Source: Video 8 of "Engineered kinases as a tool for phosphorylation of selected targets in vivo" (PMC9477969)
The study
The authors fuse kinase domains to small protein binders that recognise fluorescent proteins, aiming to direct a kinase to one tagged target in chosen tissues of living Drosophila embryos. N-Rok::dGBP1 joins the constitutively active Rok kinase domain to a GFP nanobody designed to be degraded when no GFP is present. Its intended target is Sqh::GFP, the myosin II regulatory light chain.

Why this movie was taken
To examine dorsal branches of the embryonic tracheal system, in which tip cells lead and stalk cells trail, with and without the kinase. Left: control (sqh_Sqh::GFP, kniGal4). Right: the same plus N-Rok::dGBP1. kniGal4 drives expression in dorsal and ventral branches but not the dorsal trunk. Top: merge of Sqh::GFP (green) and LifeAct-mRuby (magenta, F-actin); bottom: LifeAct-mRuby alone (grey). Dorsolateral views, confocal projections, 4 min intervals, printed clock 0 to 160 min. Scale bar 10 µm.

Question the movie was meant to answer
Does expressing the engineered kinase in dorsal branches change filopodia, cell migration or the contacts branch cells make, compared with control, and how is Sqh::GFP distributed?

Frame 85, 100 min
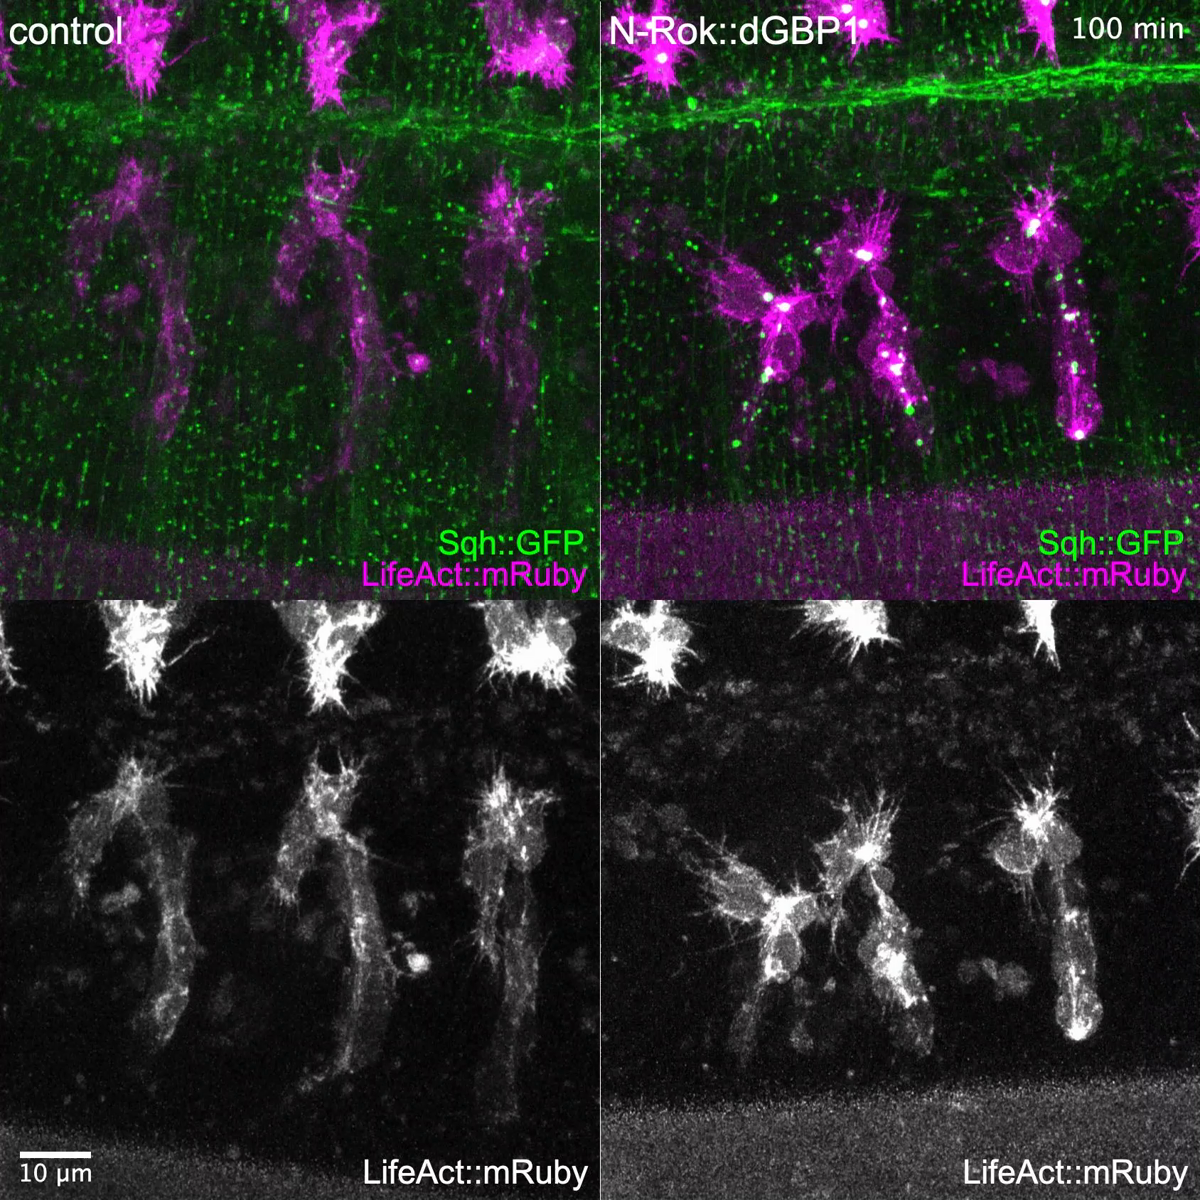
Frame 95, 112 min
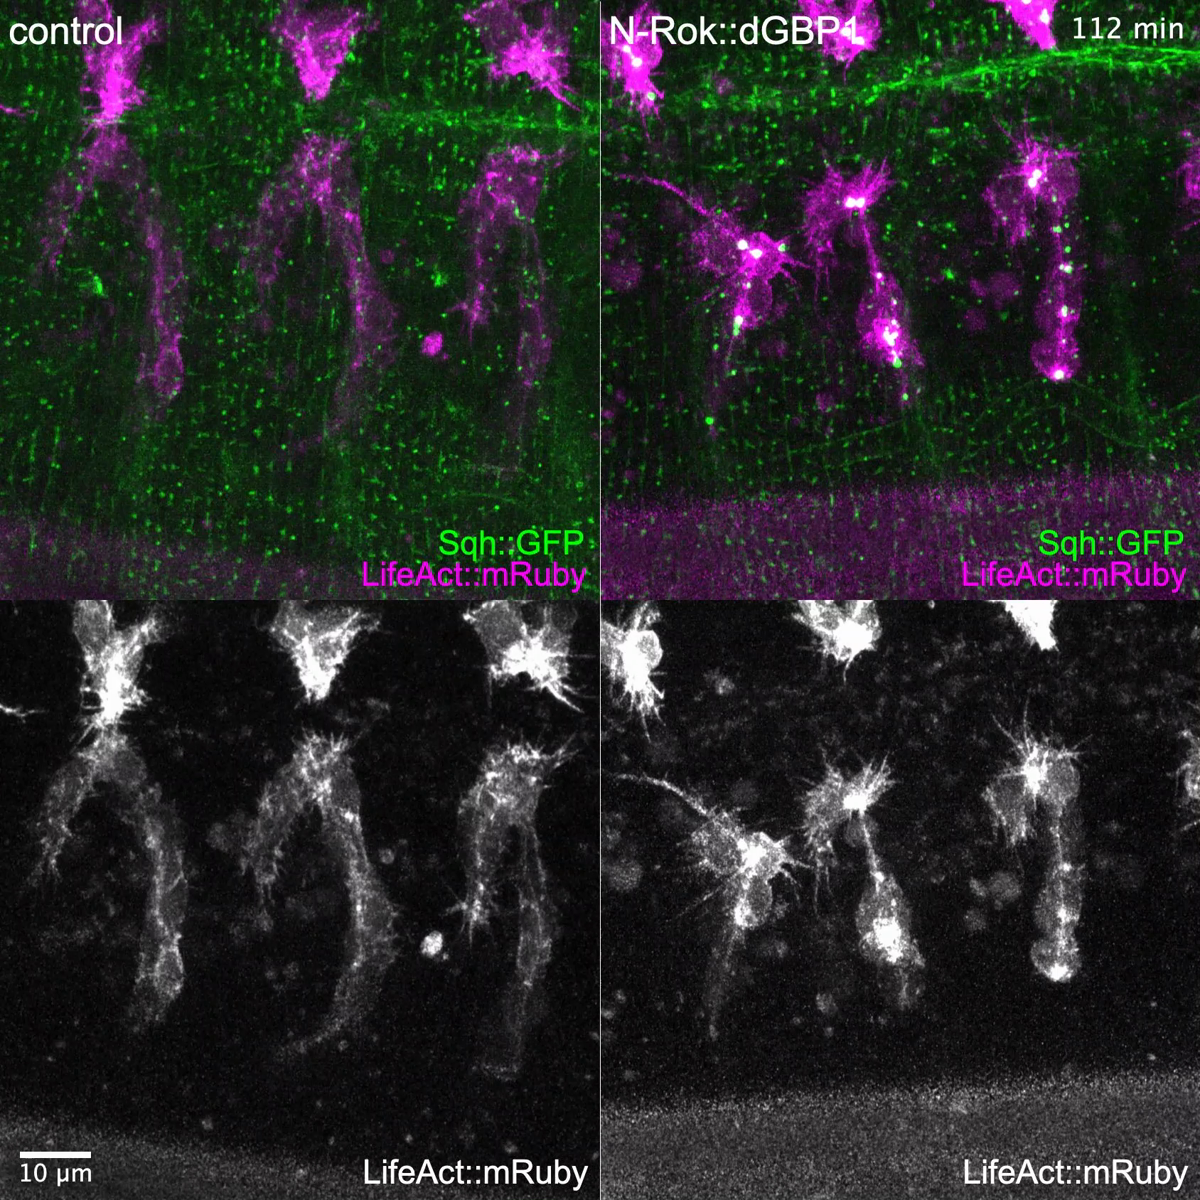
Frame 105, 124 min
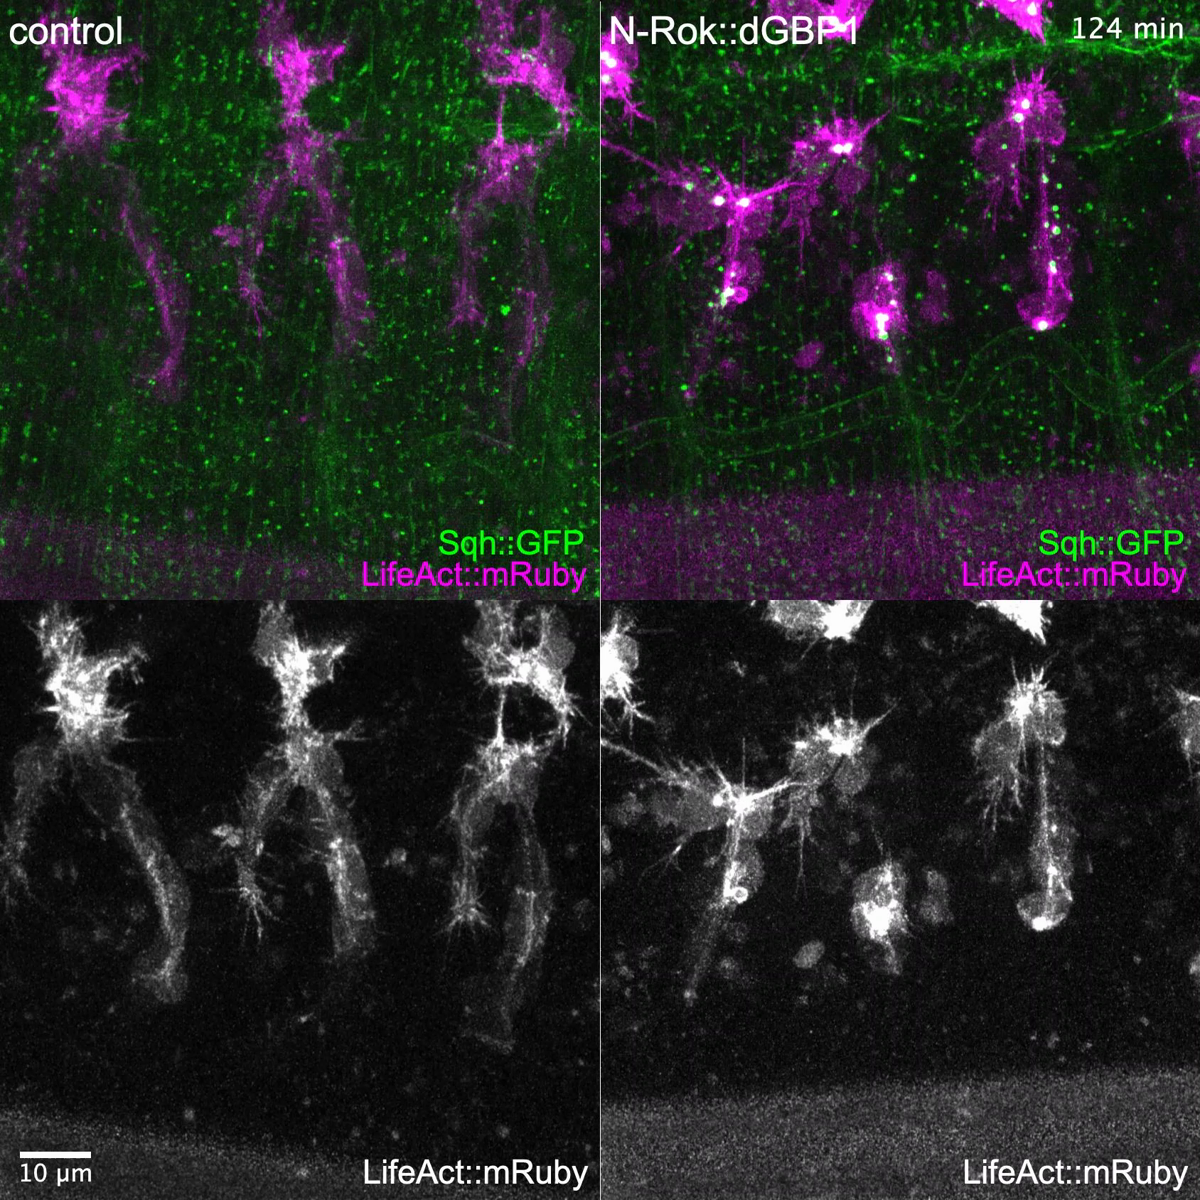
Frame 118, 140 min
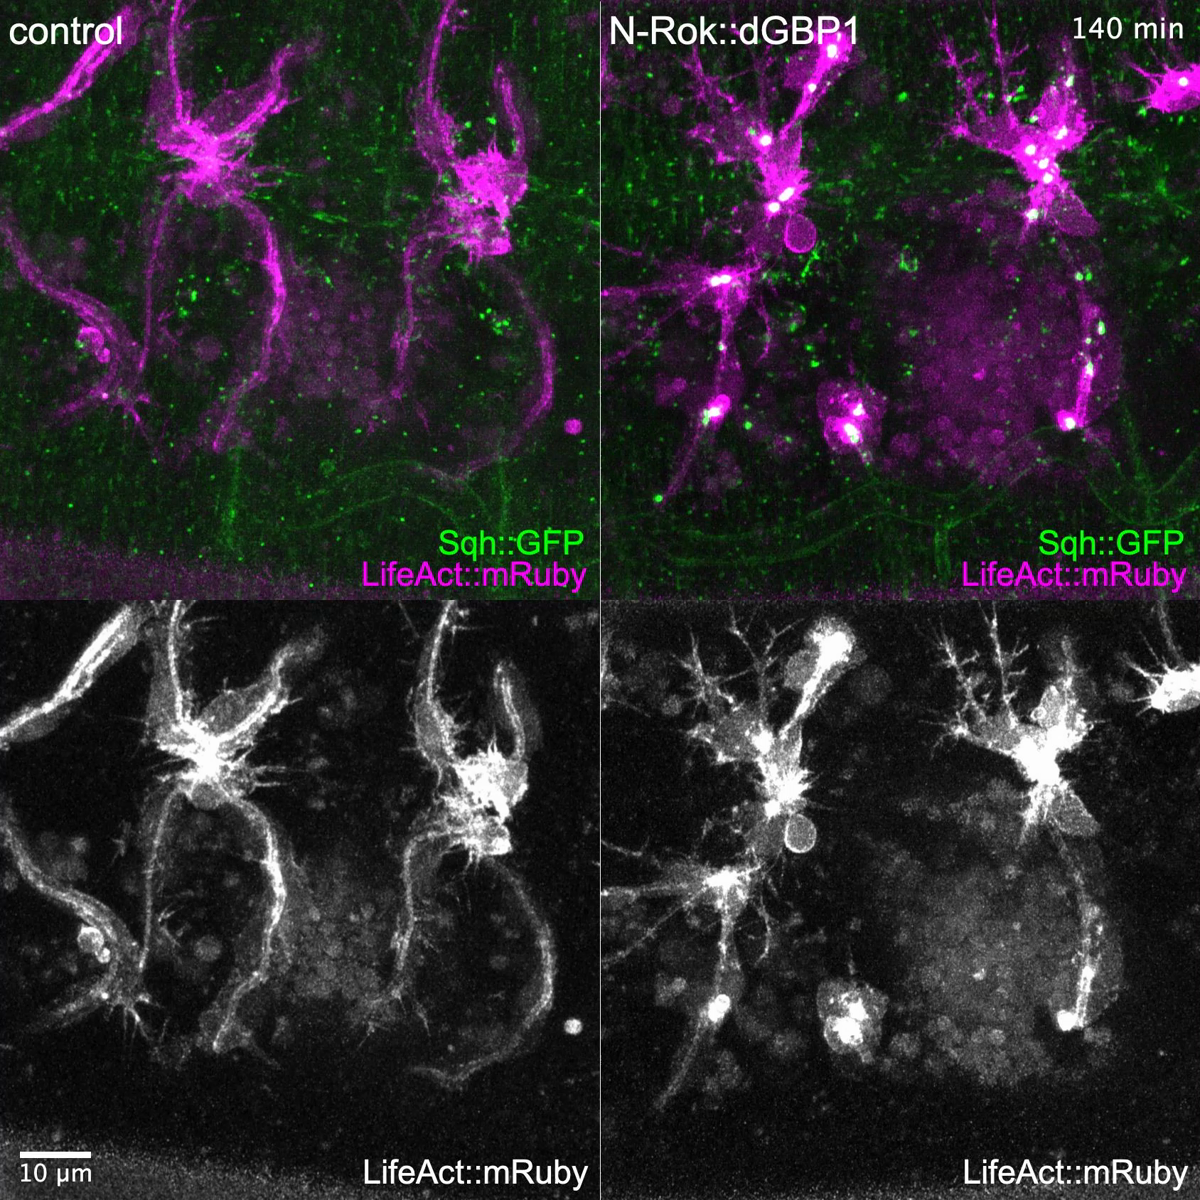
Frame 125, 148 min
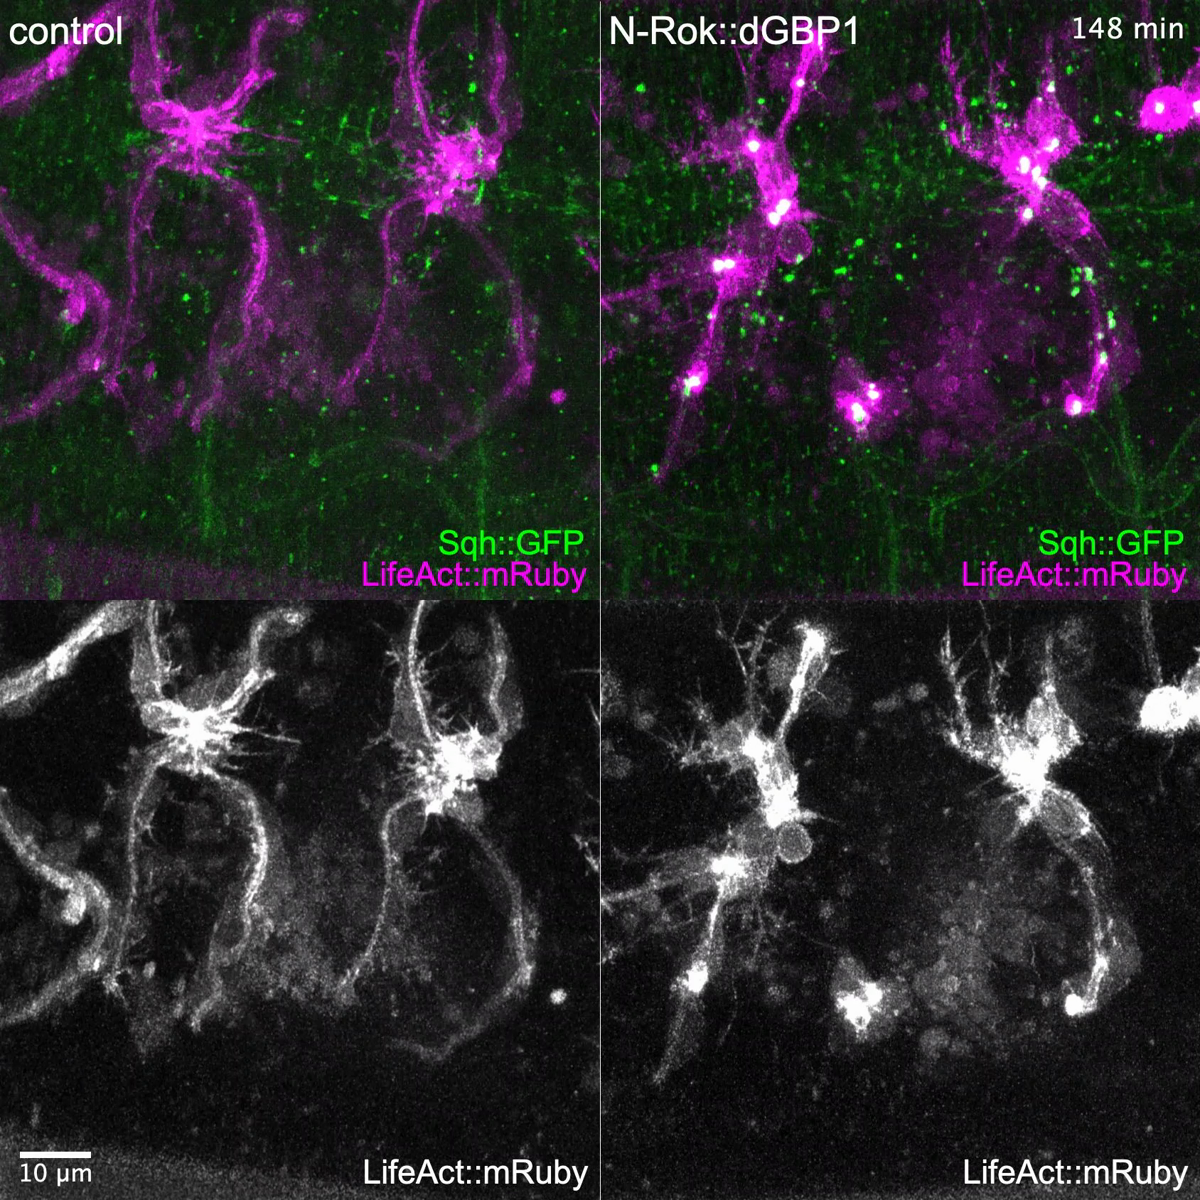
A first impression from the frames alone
The tip visibly separates from its stalk, yet keeps protruding and reaches its contralateral partner. Seen: only a thin F-actin strand joins tip and stalk at 100-112 min, and none is visible at 120-124 min. The stalk remains as a compact island rich in Sqh::GFP foci. The tip keeps its filopodia, advances on the seam and touches its partner from 132 min. Known: tips normally pull stalk cells that stay attached, and closing epidermis can carry tips to the midline. Inference: stalk hypercontractility opposes tip traction until the junction fails, and the tip does not need followers for the last stretch. An undetected tether or passive carriage by the epidermis could also explain it.

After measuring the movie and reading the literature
Torn-off airway tip still reaches the midline
In a fly embryo made to over-activate myosin in its airway branches, the leading cells of one of three branches lost their visible link to the cells behind yet kept pace with an intact neighbour and met the opposite side, while joined to the next branch; the source paper already reports the tearing and the shared contact.

What could not be tested comes first. This movie has no membrane or junction marker, no kinase-dead branch and no force measurement, so the cause of the break is open. The one mechanical test available, a jump in tip speed on release, did not favour a strongly restraining stalk: the detached tip sped up from 0.64 to 0.88 µm/min, but the intact neighbour rose from 0.53 to 0.97.

Tracheal branches grow as tip cells crawl dorsally and stretch the stalk cells behind them. In one of three kinase branches here, and none of three controls, that link is lost. A bright actin strand joins tip and stalk until 112 min, is barely above noise at 116, and is near background at all eleven timepoints from 120 to 160 min, including after the refocus. The right kinase branch stays brighter throughout. Control branches are displayed dimmer and their lowest readings overlap the detached one, so their continuity rests partly on the eye. Tip and stalk foci move from 13 to 29 µm apart while the neighbour keeps its length.

The tip goes on. From 112 to 136 min it moves 12.4 µm, the intact tip 12.3, the stalk remnant 3.1 and the presumed epidermal dots about 5.4. Carriage explains under half. Contact with the partner begins at 132 min.

Two parts of the reading shrink. A stalk that fails to extend is likely, since it lagged the tip before the break, but tension is not separated from weak adhesion, and the right branch carried myosin foci without breaking. And the tip was not alone: from 120 min a bright link joins it to the left branch. Whether it was helped is unknown; its leftward drift matches drift of the whole field. So 'needs no followers' is not shown.

The paper already has the event: 10 of 104 kinase branches detached, 16 of 104 kept contact with a neighbour, some reached the partner as a cluster, and this movie's legend names both defects. Figure 6b marks this branch. Figures 5 and 7 add no case. The other kinase movie shows none in three branches by eye.

What is left is kinetic and rests on one tip and one neighbour: pace kept after losing the stalk. Timing the detached branches with a membrane marker, with and without neighbour contact, would test it.

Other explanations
(1) Unseen thin membrane tether: about 15%. For: LifeAct only, projections, and at 116 min the strand is already within background range. Against: no path above near-background at 11 of 11 timepoints from 120 to 160 min, including after the refocus. 
(2) Passive carriage by epidermis: about 10% as sole cause, likely contributory. For: puncta moved 5.4 of 12.4 µm. Against: about 7 µm remains and the seam gap closes. The shift method recovers a known shift exactly (-13,-8), and 4 of 5 windows mostly agree, but the 96-100 min interval fails in all windows and the 250-420 window is unreliable until 120 min. That the puncta are epidermal is assumed. 
(3) Towing or support by the left neighbour: about 25% as a contribution. For: continuous path from 120 min. Against: the tip's leftward drift of 49 px at 112-136 min is matched by about 47 px of whole-field drift, so it is not evidence of sideways pull; the left branch lies behind the tip. 
(4) Weak tip-stalk adhesion or tearing of a tip process, without excess stalk tension: about 35%. For: no neighbour-exceeding speed jump. Not separable without a junction marker. 
(5) Stalk death or photodamage: under 10%. The island persists to 160 min; no death marker.

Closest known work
PMC9477969 (opened, source) is the nearest: same branch, same detachment, same shared contact. Left as new: only the kinetics of one tip. 
PMC7729023 (opened, passages): tip pulling drives dorsal branch extension; activated Diaphanous stops stalk elongation while tips keep filopodia; no tip breaking away in the passages read. 
PMC13260368 (opened, part): trunk and epidermis move dorsally together and tips migrate behind the epidermal edge; no tip detachment in the part read. 
PMC5117212 and PMC4832058: search results only, not opened. Caussinus 2008 and Ochoa-Espinosa 2017 are known only as cited by the source.

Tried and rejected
Threshold segmentation merged neighbouring branches, so Sqh foci were tracked. Two automatic control-continuity tests were poor: row maxima ran past branch ends, and automatic seeds often landed on debris, reading 20-33 in 7 of 39 cases. Hand-placed seeds gave 31-81 in 12 of 12 cases. The first post-140 test returned 0 at 144 and 160 min because its seed lay outside the allowed area; it was repeated with valid seeds. The upper NCC window in a check was unusable. Leftward tip drift was first read as towing and is withdrawn. Nine literature searches were run; none surfaced another report of this event, in titles and abstracts only.

